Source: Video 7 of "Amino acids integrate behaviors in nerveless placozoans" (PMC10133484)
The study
The authors film Trichoplax adhaerens (Grell's strain H1), a small, flat, irregularly shaped marine animal with three cell layers and no recognised neurons or muscles, which glides on ventral cilia. They record its locomotion and feeding with and without algal food, and test what amino acids and ATP added to the seawater do to these behaviours.

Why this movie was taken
It is part of the tests of glutamate in the absence of food. An animal on glass in artificial seawater is filmed first without the drug (control), then after 0.1 mM L-glutamate is added. The frame at which it is added is not known from the file. Single panel; the animal is the dark, granular body on a pale background. No fluorescent marker is mentioned; the greenish tint is not a reporter. Stated magnification 80X, time-lapse 300X; the methods give 10 or 30 s between images, without saying which applies here. The first and last frames show no clock, label or scale bar.

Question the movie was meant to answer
Does adding L-glutamate change the animal's movement, shape or body area when no food is present, and if so, how?

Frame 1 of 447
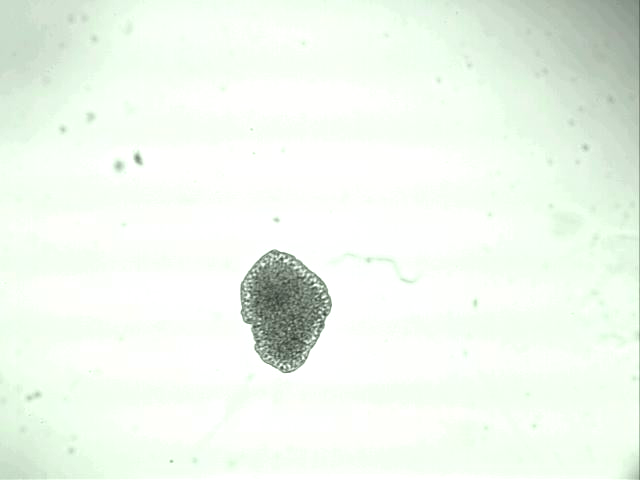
The animal is a sheet of cells that must coordinate itself without recognised neurons or muscles. From other work, ciliated cells of the lower epithelium carry it over the glass, interspersed with lipophil cells that release algae-lysing secretions and with gland cells, many of them peptide-secreting. A contractile upper epithelium covers the top, and branching fibre cells lie between. When a Trichoplax meets algae it typically stops, flattens, and digests them externally under its body. Placozoan genomes encode many glutamate receptors, so the test is whether glutamate alone, as a possible food-like cue or an internal-type signal, can shift this behaviour when there is nothing to eat.

The animal now appears intact and fairly compact, presumably in its control state. Its dense, granular centre suggests a thicker or more cell-packed region, while the paler, coarsely mottled margin suggests a thinner sheet that lets more light through; individual cell types cannot be identified without labels. A continuous edge, with only a small notch on one flank, argues against damage or disintegration. No algal patch is evident around it, only sparse debris. One frame cannot show whether the cilia are driving it forward, so this outline serves as the baseline for position, shape and area.

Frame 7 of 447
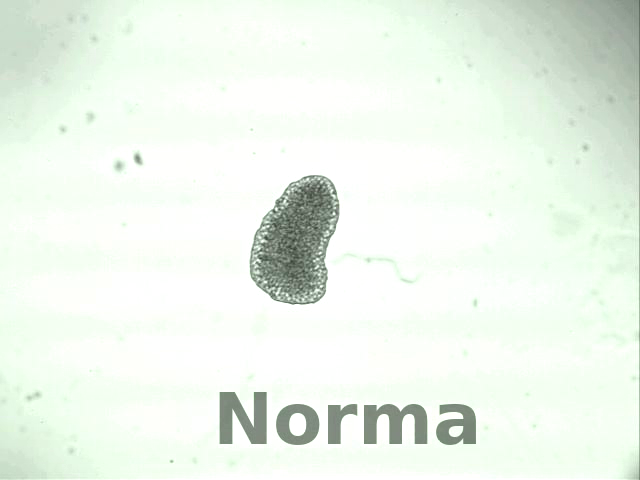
The untreated animal is gliding and continually remodelling its outline, so active movement and shape change are its baseline without glutamate; the "Norma" caption, probably a clipped "Normal", supports the control reading. The body shifts by about half its length, mostly early on, then advances little while it keeps reshaping. It rounds up, elongates, becomes lobed and ends as a curved bean, with no obvious large change in area.

The travel is best explained by ventral cilia, since the surrounding debris stays put. The reshaping probably arises as cilia in different regions pull in different directions while contractile epithelial cells and perhaps fibre cells adjust tension; neither beating nor single-cell contraction is resolved here. The first notch disappears and others open and close elsewhere, so these are transient folds or indentations of a pliable margin rather than wounds. Later shape changes or brief slowing alone therefore cannot be credited to glutamate.

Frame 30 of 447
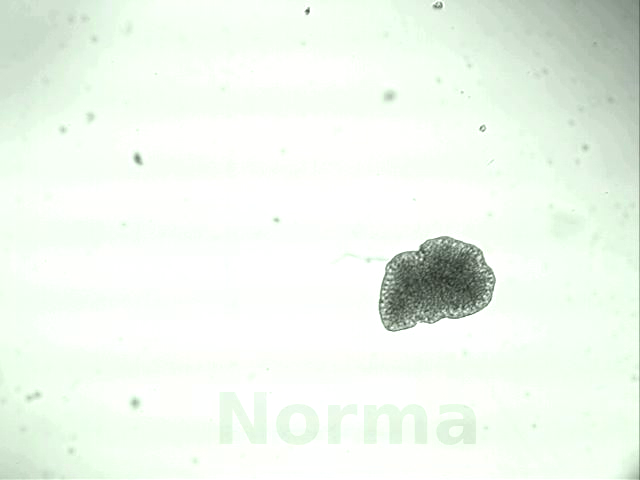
The animal switches from reshaping nearly in place to vigorous travel. It first lengthens, squares off and folds its margin while its centre barely shifts. It then glides nearly two body lengths in one curving run, turning from lengthwise to broadside as it goes. The acceleration and bending probably reflect ventral cilia coming into alignment, then turning as different regions pull unequally, with epithelial contraction helping to fold the edge. Its area stays within about a tenth of its starting value and its centre stays dense, so there is no sign of feeding-like flattening.

In the last step the animal appears far back along its route, but it has hardly moved over the glass. A dark particle that had stayed put now shifts by almost the same distance and direction, and new particles enter view, so the dish was recentred under the microscope. The specks and thread-like mark that do not shift must lie in the optics. The body keeps its notched, elongated form through the jump. The caption is fading and nothing yet announces glutamate, so this is normal untreated travel.

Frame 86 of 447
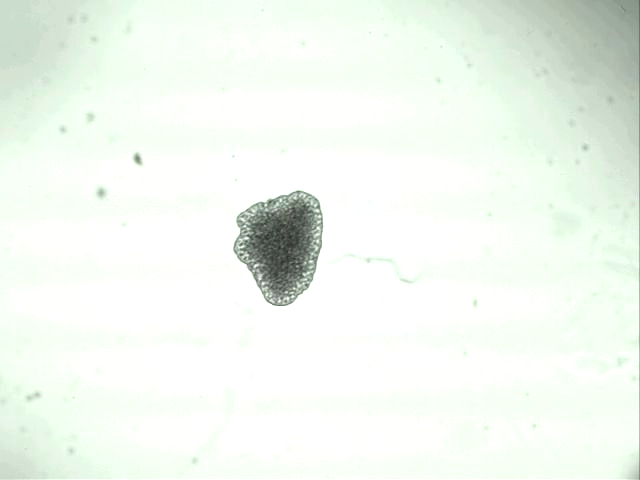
With no food to hold it, the untreated animal keeps searching: its ventral cilia carry it out one way and then back across the glass, over one and a half body lengths net, in uneven steps. Particles that sit in the dish stay put throughout this run, so the travel is active gliding rather than drift. A deep, dark notch forms in the flank partway through and is gone soon after, consistent with a reversible fold where local pull or epithelial tension buckles the sheet.

Two apparent jumps, one at the start of the run and one near its end, are recentrings of the dish: dish-bound particles move with the animal by nearly the same amount. Neither is followed by a pause or spreading, so being moved does not by itself stop the animal. It ends as a tapered wedge with a scalloped margin, the sort of outline that forms and vanishes within a few images here. Its footprint wanders by about a tenth with no lasting contraction, a steady untreated baseline. No caption yet marks glutamate, so no response can be assigned.

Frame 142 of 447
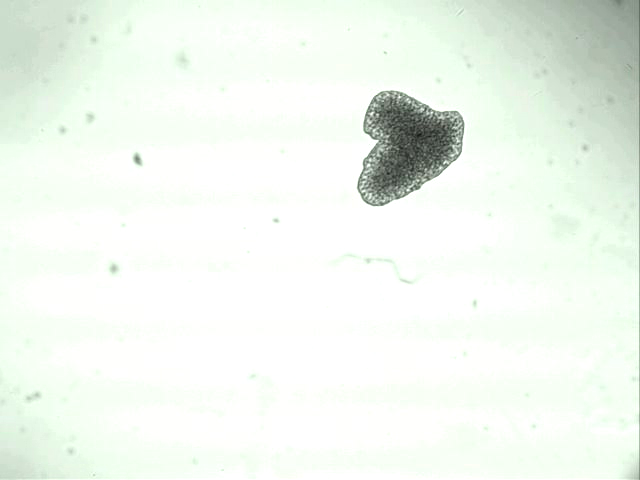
The animal keeps searching and still shows no feeding-like arrest. It glides about a body length from its last position, comes partway back, then slows and stretches nearly in place into a long oval before moving off along that long axis. Particles in the dish stay put during this, so the reversal and slowing are its own. Probably the ventral cilia pull in opposing directions along the body while stretching it, until one end prevails. It then glides nearly two body lengths, rounding up, elongating and becoming lobed on the way.

Near the end the dish is recentred by about half a body length, with a dish-bound particle moving in step with the animal; this is not the animal's own motion and causes no pause. The animal ends heart-shaped, with a deep cleft in one flank, probably another fold or unequal pull between lobes. Its footprint stays close to its earlier value and its centre stays dense, arguing against lasting contraction or flattening. Without a glutamate label, no drug response can be assigned.

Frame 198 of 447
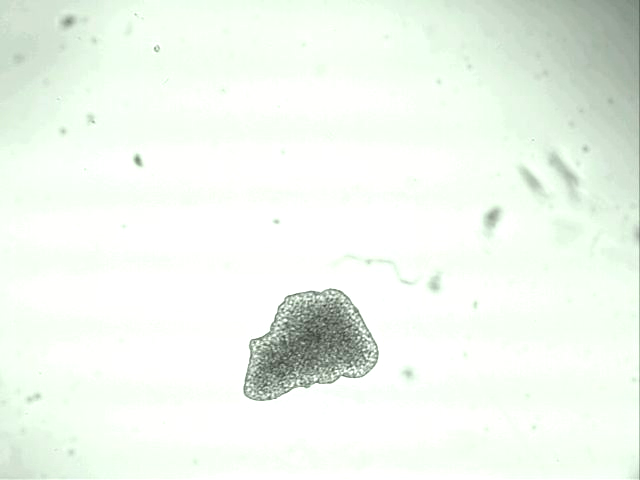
The animal breaks off its search and performs a feeding-like stop-and-flatten with no algae evident beneath it. First it keeps gliding, well over a body length in each of two runs separated by a recentring of the dish. It rounds up, and as the dish is recentred again it starts to open. Over about a dozen images it spreads almost motionless, its centroid shifting by under one per cent of a body length per image, to just over twice its earlier footprint. Its dark centre pales to match the margin, as expected if the same tissue becomes thinner, while the rim becomes toothed. It then draws in its lobes and regains a dense centre, though its footprint is still about a quarter larger than before.

Ventral cilia probably stop while the contractile upper epithelium relaxes, then tenses again. Earlier recentrings brought no such stop, so mechanical disturbance is a weak explanation. In other work untreated Trichoplax without food pauses rarely (PMC4558020), but spontaneous pauses with spreading edges do occur (PMC5612019). No caption announces glutamate here.

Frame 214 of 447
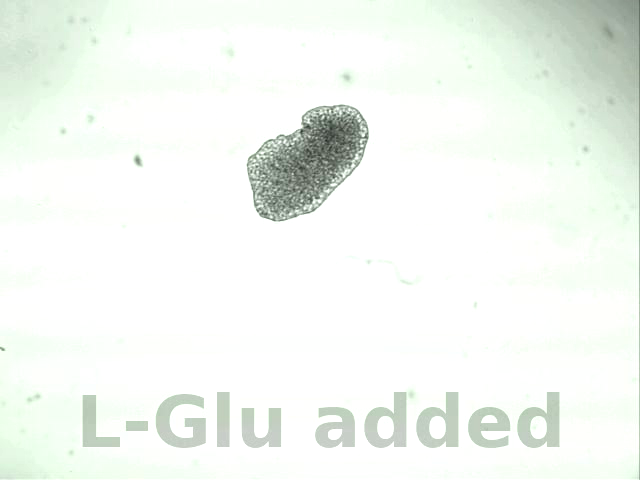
Glutamate now enters the story: the "L-Glu added" caption begins to fade in here, together with a change in brightness and a new set of particles, so a new stretch of recording starts. The stop-and-flatten episode before it therefore belongs to the untreated period, and shows that the animal can spread and recover without added glutamate or visible food.

Before the caption, the untreated animal resumes gliding, stretches into a narrow trailing or leading lobe, rounds up with a cleft flank, then moves partly out of view. Particles in the dish stay put, so ventral cilia probably drive this travel, with unequal pull and epithelial tension reshaping the sheet.

It then reappears more than two body lengths away. A break in recording, with the dish handled to add solution, explains that jump better than a sudden behavioural response. The animal is intact, notched and still dense-centred, and its footprint is within the range seen while regathering, so no glutamate effect can be assigned yet.

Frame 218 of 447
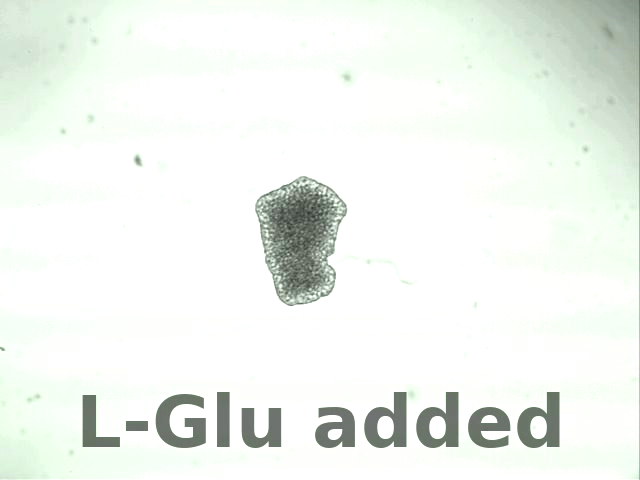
In the first frames after the glutamate caption appears, the animal neither stops nor flattens: it keeps gliding, bends and steers. It draws one end out into a narrow, initially paler lobe that swings round and leads. The broader, dense-centred end then follows, carrying the body a little over half its length while its long axis turns. Surrounding particles stay put, so this is active travel rather than drift from adding solution.

Ventral cilia under the leading lobe probably pull in a new direction before those under the rest of the body realign. The sheet folds at the junction: the inner bend becomes a sharp angle, then narrows to a notch as the two parts line up. Epithelial tension may help shape it.

The outline may be slightly smaller, but narrowing and folding could account for that. Similar bending occurred before treatment, so no glutamate-specific response is evident yet; if the drug has reached the animal, it has not caused immediate arrest.

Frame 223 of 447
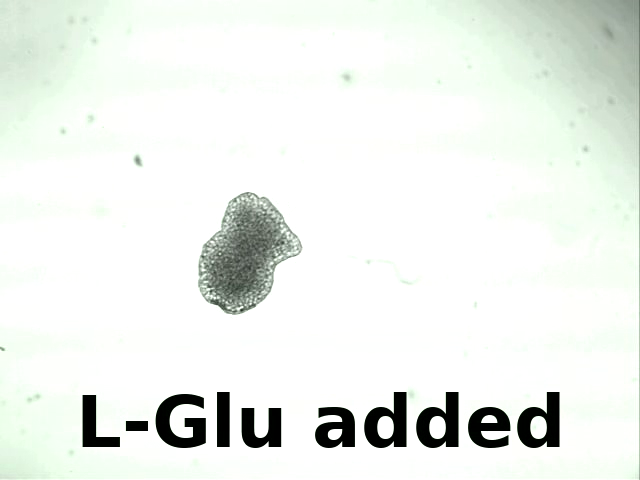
With the glutamate caption up, the animal still neither arrests nor spreads. It turns and remodels, shifting a little under half a body length, mostly early, then advancing little as its outline keeps changing. Particles stay put, so its own cilia probably drive this.

The flank notch left from the previous turn opens out, while a new one forms on the opposite side and deepens into a dark pocket. The darkness suggests tissue doubling over or bunching there, lengthening the light path. A lobe beside the pocket broadens and the fold shallows and disappears, leaving a teardrop with a narrow end. A pointed side lobe then juts out, with a small dark fold at the broad end. Neighbouring ciliary fields probably pull apart and buckle the sheet, while epithelial tension may draw it in.

The animal looks most compact when the pocket is deepest, then recovers, so folding explains this better than lasting contraction. Comparable folding occurred before treatment; these few frames show no distinct glutamate effect.

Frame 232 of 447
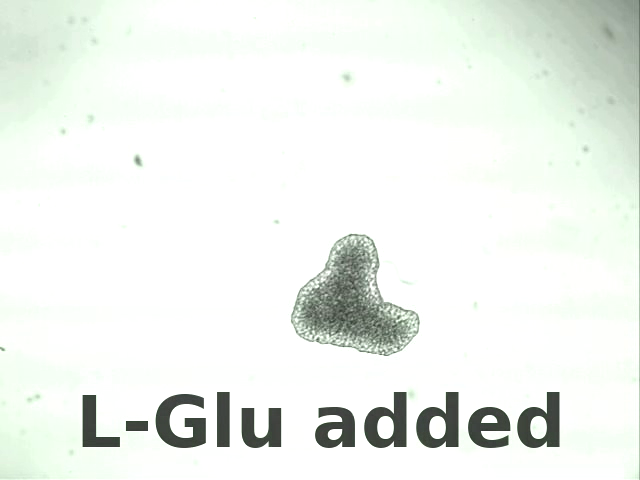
The animal, with glutamate labelled as added, now spreads modestly, but while travelling rather than in a feeding-like stop. It glides over half a body length, squares off and lengthens, and its centre pales; its footprint is briefly about 40% larger than in the compact start. The tissue probably thins as contractile epithelium relaxes or opposing ciliary fields stretch it. The dense centre soon returns within a few images, and the expansion is smaller and briefer than the untreated episode at frame 198, so it is not yet a distinct glutamate effect.

The animal next turns sharply back and narrows into a spindle. Side lobes then emerge and one advances outward, leaving a boomerang with a deep inner bend, as if ventral cilia in different regions were pulling apart. Debris in the dish stays put, so this is active movement; each image still brings a sizeable shift, and nothing resembles an arrest.

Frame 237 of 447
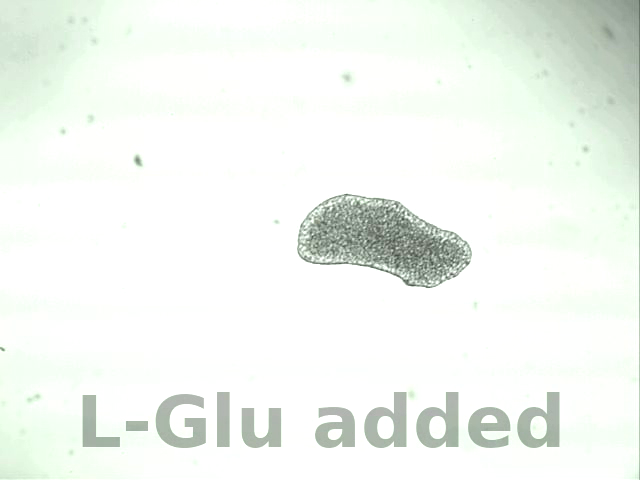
The animal, labelled as having glutamate added, turns and sets off again, spreading modestly as it goes. It first draws in the lobe that had been reaching outward, becoming a compact, dense-centred oval. Next it pivots in place, and two dark folds pinch a small pointed lobe from one flank. It then reverses and glides a little over half a body length broadside, with the folded flank trailing and smoothing out. Debris stays put, so its ventral cilia have probably realigned across the long axis; any margin can lead.

Its centre pales and its footprint grows perhaps a quarter from the compact oval, suggesting thinning by epithelial relaxation or ciliary stretching. This is a second modest expansion while travelling under the glutamate caption, but smaller than the untreated spreading and not feeding-like arrest, so a drug effect remains unproven.

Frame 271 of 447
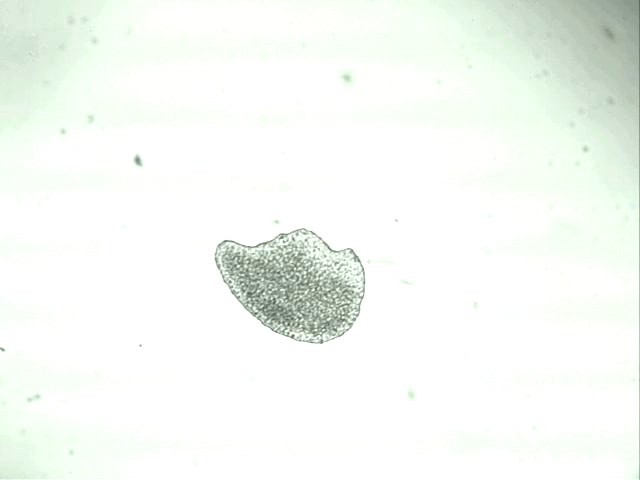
The animal now performs its first clear stop-and-spread under glutamate, with a ruffled margin. It holds its place for more than twenty images, its centroid barely shifting, while its footprint grows to about 1.6 times that of the compact oval seen just before. A pale, blunt lobe pushes out at right angles to its long axis, scallops form around most of the edge, and dark folds appear in the body and at the narrow end. The ventral cilia have probably stopped or lost a common direction while the upper epithelium relaxes, with uneven edge tension puckering the rim. The body pales less completely than in the untreated episode at frame 198 and keeps its folds, so this is a weaker version of the same act.

The folds then fade and part of the edge smooths. The dense region shifts from the new lobe to the opposite end, which leads as the animal glides about half a body length and gathers into a half-moon. Dish particles stay put while it leaves. The footprint falls back only partly. One untreated episode keeps a glutamate effect unproven.

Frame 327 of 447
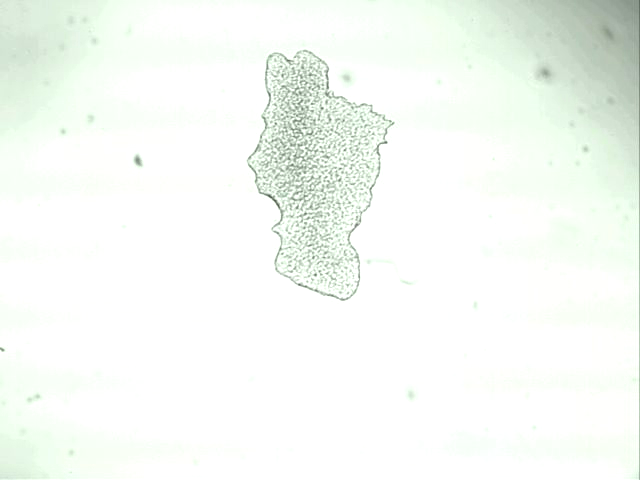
Under the glutamate caption, the animal now flattens strongly and twice, largely while not travelling. It opens from the compact half-moon into a pale, three-lobed sheet that barely shifts, about 1.6 times the half-moon's footprint. Next it stretches, leaving dense tissue at both ends and a paler middle, probably because ciliary fields pull apart. It then glides about half its own length, led by one end, and mostly regathers with a dark centre. From there it spreads again nearly in place, elongating into a jagged sheet about 1.8 times the half-moon and well over twice its untreated gliding size, still flat at the end.

The loss of the dense centre across the body suggests real thinning, probably as contractile epithelium relaxes; the scalloped rim suggests uneven edge tension. This last spread exceeds the untreated episode at frame 198 by about a third in area. The cycle of stop, spread, gather and short glide is repeating within some 35 images. Recurrent flattening fits a feeding-like glutamate response, though the control episode means it may be spontaneous.

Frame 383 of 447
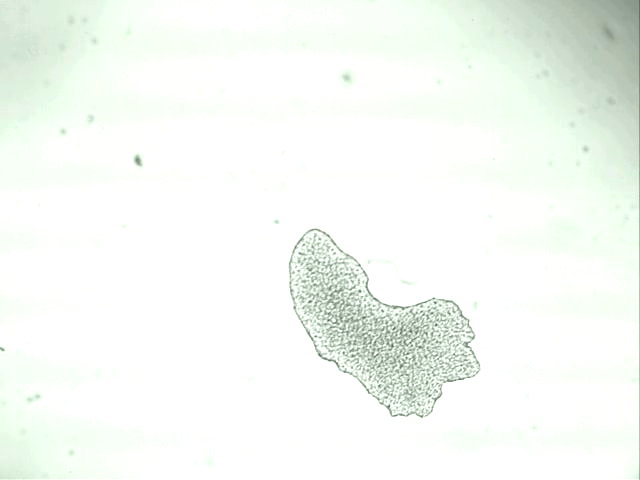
The flattening under glutamate proves reversible and recurs. The animal first holds its jagged, spread shape nearly in place, then draws in both ends and gathers into a dense-centred dome with roughly 40% less footprint. It next glides most of a body length with a smoother margin, stalls and spreads again into a pale, bent sheet, almost as broad as at frame 327. Midway through this stall it makes a partial, aborted gathering: within three images the centre darkens and the footprint drops by about a fifth, then the sheet reopens. By the end it has begun to narrow.

Contractile epithelium probably tenses during gathering and relaxes during spreading, while ventral cilia regain and then lose a shared direction. The aborted gathering shows that tension can rise across the body without gliding restarting. During the stall, several teeth along the broad end stay fixed while other flanks draw in, suggesting local adhesion or opposing ciliary pull.

Repeated pause-and-spread cycles strengthen the case for feeding-like behaviour under glutamate, but the control episode still prevents attributing them to the drug.

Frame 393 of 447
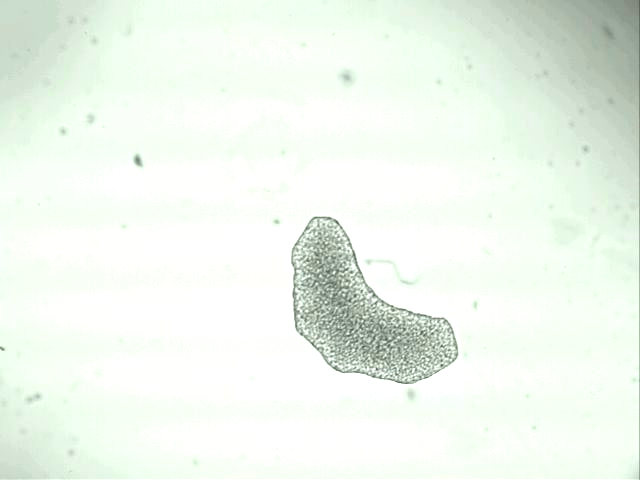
The animal ends its latest spread without leaving the site, gathering tissue rather than starting a new run. It withdraws the scalloped broad end over several steps until that margin is nearly smooth, and its footprint falls by about a fifth. Contractile epithelium probably regains tension while local attachments to the glass let go. The last teeth persist at one corner before disappearing, which fits adhesion, though opposing ciliary pull remains possible. The illumination also drops at the end, so the denser centre is only weak evidence of thickening.

Meanwhile the narrow end reaches outward, hooks round toward the inner bend, then straightens and pulls back. This is probably a local turn of its ciliary field that failed to recruit the rest of the body. The footprint remains nearly twice that of the untreated gliding animal, so the gathering is far from complete. Another spread-and-gather cycle under glutamate makes recurrence clearer, but still does not separate a drug response from the untreated episode.

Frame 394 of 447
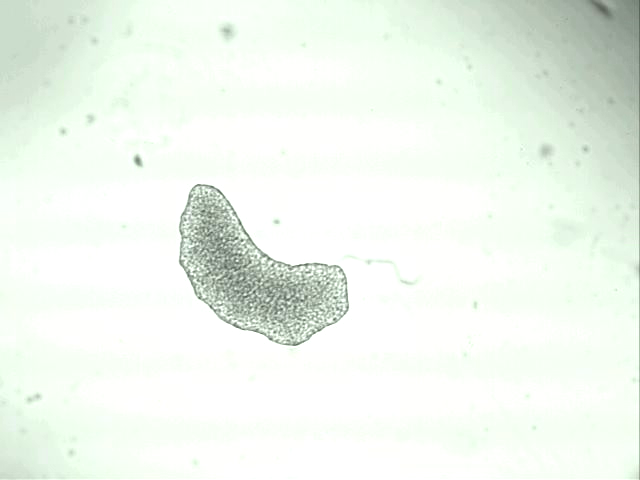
The animal hardly glides during this step: the dish was recentred under the microscope. It appears about half a body length away with its bent form largely preserved, and a dish-bound particle well away from it shifts by nearly the same distance and direction. What is left for the animal's own movement is less than a tenth of its length, and new particles enter view at the edge as the whole dish moves.

The animal itself changes modestly: the broad arm bends further inward, a shallow indentation forms on its inner flank, and its outer margin ruffles, probably from uneven ciliary pull or epithelial tension. Its footprint is only a few per cent smaller, continuing the slow gathering already under way. Being moved triggers neither a stop nor a new spread, so this step carries no new glutamate effect.

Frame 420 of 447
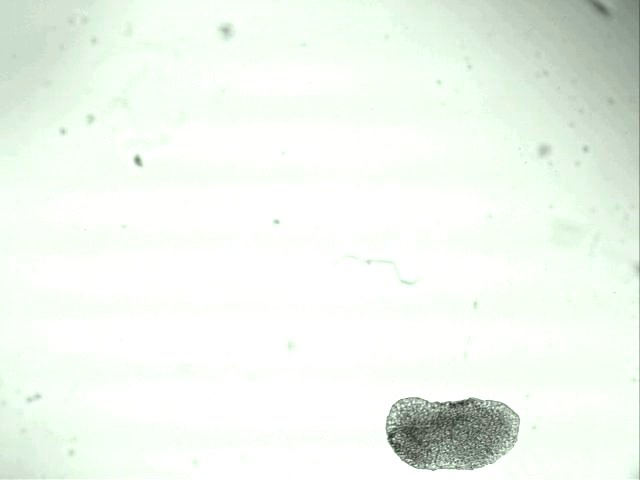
The animal breaks off its spread, travels, then gathers into its most compact form since the repeated spreading began. It first reshapes nearly in place, throwing out a pointed side lobe and becoming three-armed, then glides away. In all it covers a little more than its earlier elongated body length. Partway, travel slows and the sheet crumples: a cleft sets off a dark, rounded lobe on one flank, and soon a dark, puckered lobe bulges from the opposite side. It finally moves off again as a dense oval with dark creases along its rim.

The footprint falls by over 40%, mostly during the crumpling, back to about its untreated gliding size. Contractile epithelium probably tenses while opposing ciliary fields buckle the sheet; local darkening suggests doubled-over tissue, so folding as well as thickening reduces the area. Particles in the dish stay put throughout, so the travel is real gliding. This marks the end of the series of pauses, with directed movement restored while glutamate is presumably still present. The strong folding is not specific, since earlier untreated folding looked similar.

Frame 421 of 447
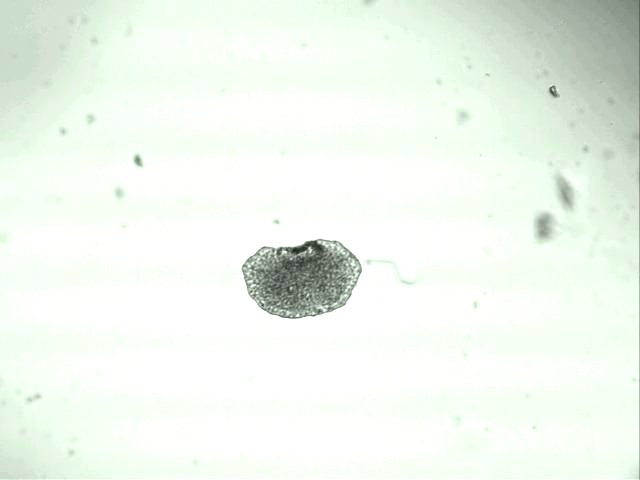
The animal mostly stays put and keeps folding, because its apparent jump of more than a body length is probably another recentring of the dish. Two loose particles, one far from the body, shift nearly as far in much the same direction, and new particles enter view. The small remainder, perhaps a sixth of a body length, is all that gliding need explain, so this is no burst of travel under glutamate.

The body itself shortens along its long axis and deepens slightly, becoming a half-moon. The shallow crease along one long flank becomes a deep, dark, irregular pocket, while the creases at one end open out and a paler rim appears around the rest. Tissue is probably doubling over where epithelial tension or opposing ciliary pull is concentrated, as the remaining edge flattens against the glass. The footprint is at most about a tenth smaller, with folding a likely cause. This prolongs the compact, folded state, but similar pockets opened and closed before, so it is not evidence of a glutamate-specific contraction.

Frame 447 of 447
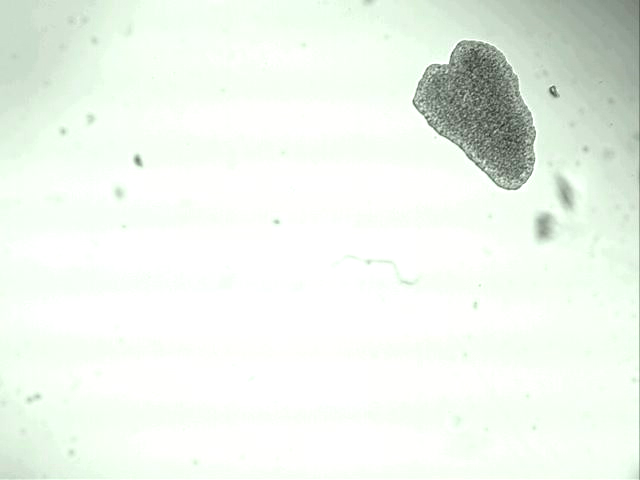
The animal leaves its compact, folded state, unfolds and resumes travelling, so glutamate has caused neither lasting contraction nor permanent arrest. First it buckles further: a dark crease on one flank and a cleft opposite nearly meet across the body, as if two ciliary fields were pulling apart. The halves round up together rather than divide. After a partial reversal, the folds disappear and the sheet stretches through a scalloped oblong into a bean and a rod, ending as a broad wedge with a shallow notch.

Particles that shifted with the dish earlier now stay put, so this net run of more than one body length is real gliding on ventral cilia. The footprint grows by roughly half, mainly through unfolding, probably with epithelial relaxation; it ends about 40% above the early untreated gliding size, but the dense, evenly granular body argues against the extreme thinning of frame 198.

Overall, the untreated animal made one full stop-and-spread, while four followed in similar length of recording under glutamate, the largest broader than the untreated one. That fits a feeding-like response promoted by glutamate, but one animal with one spontaneous episode cannot prove it.

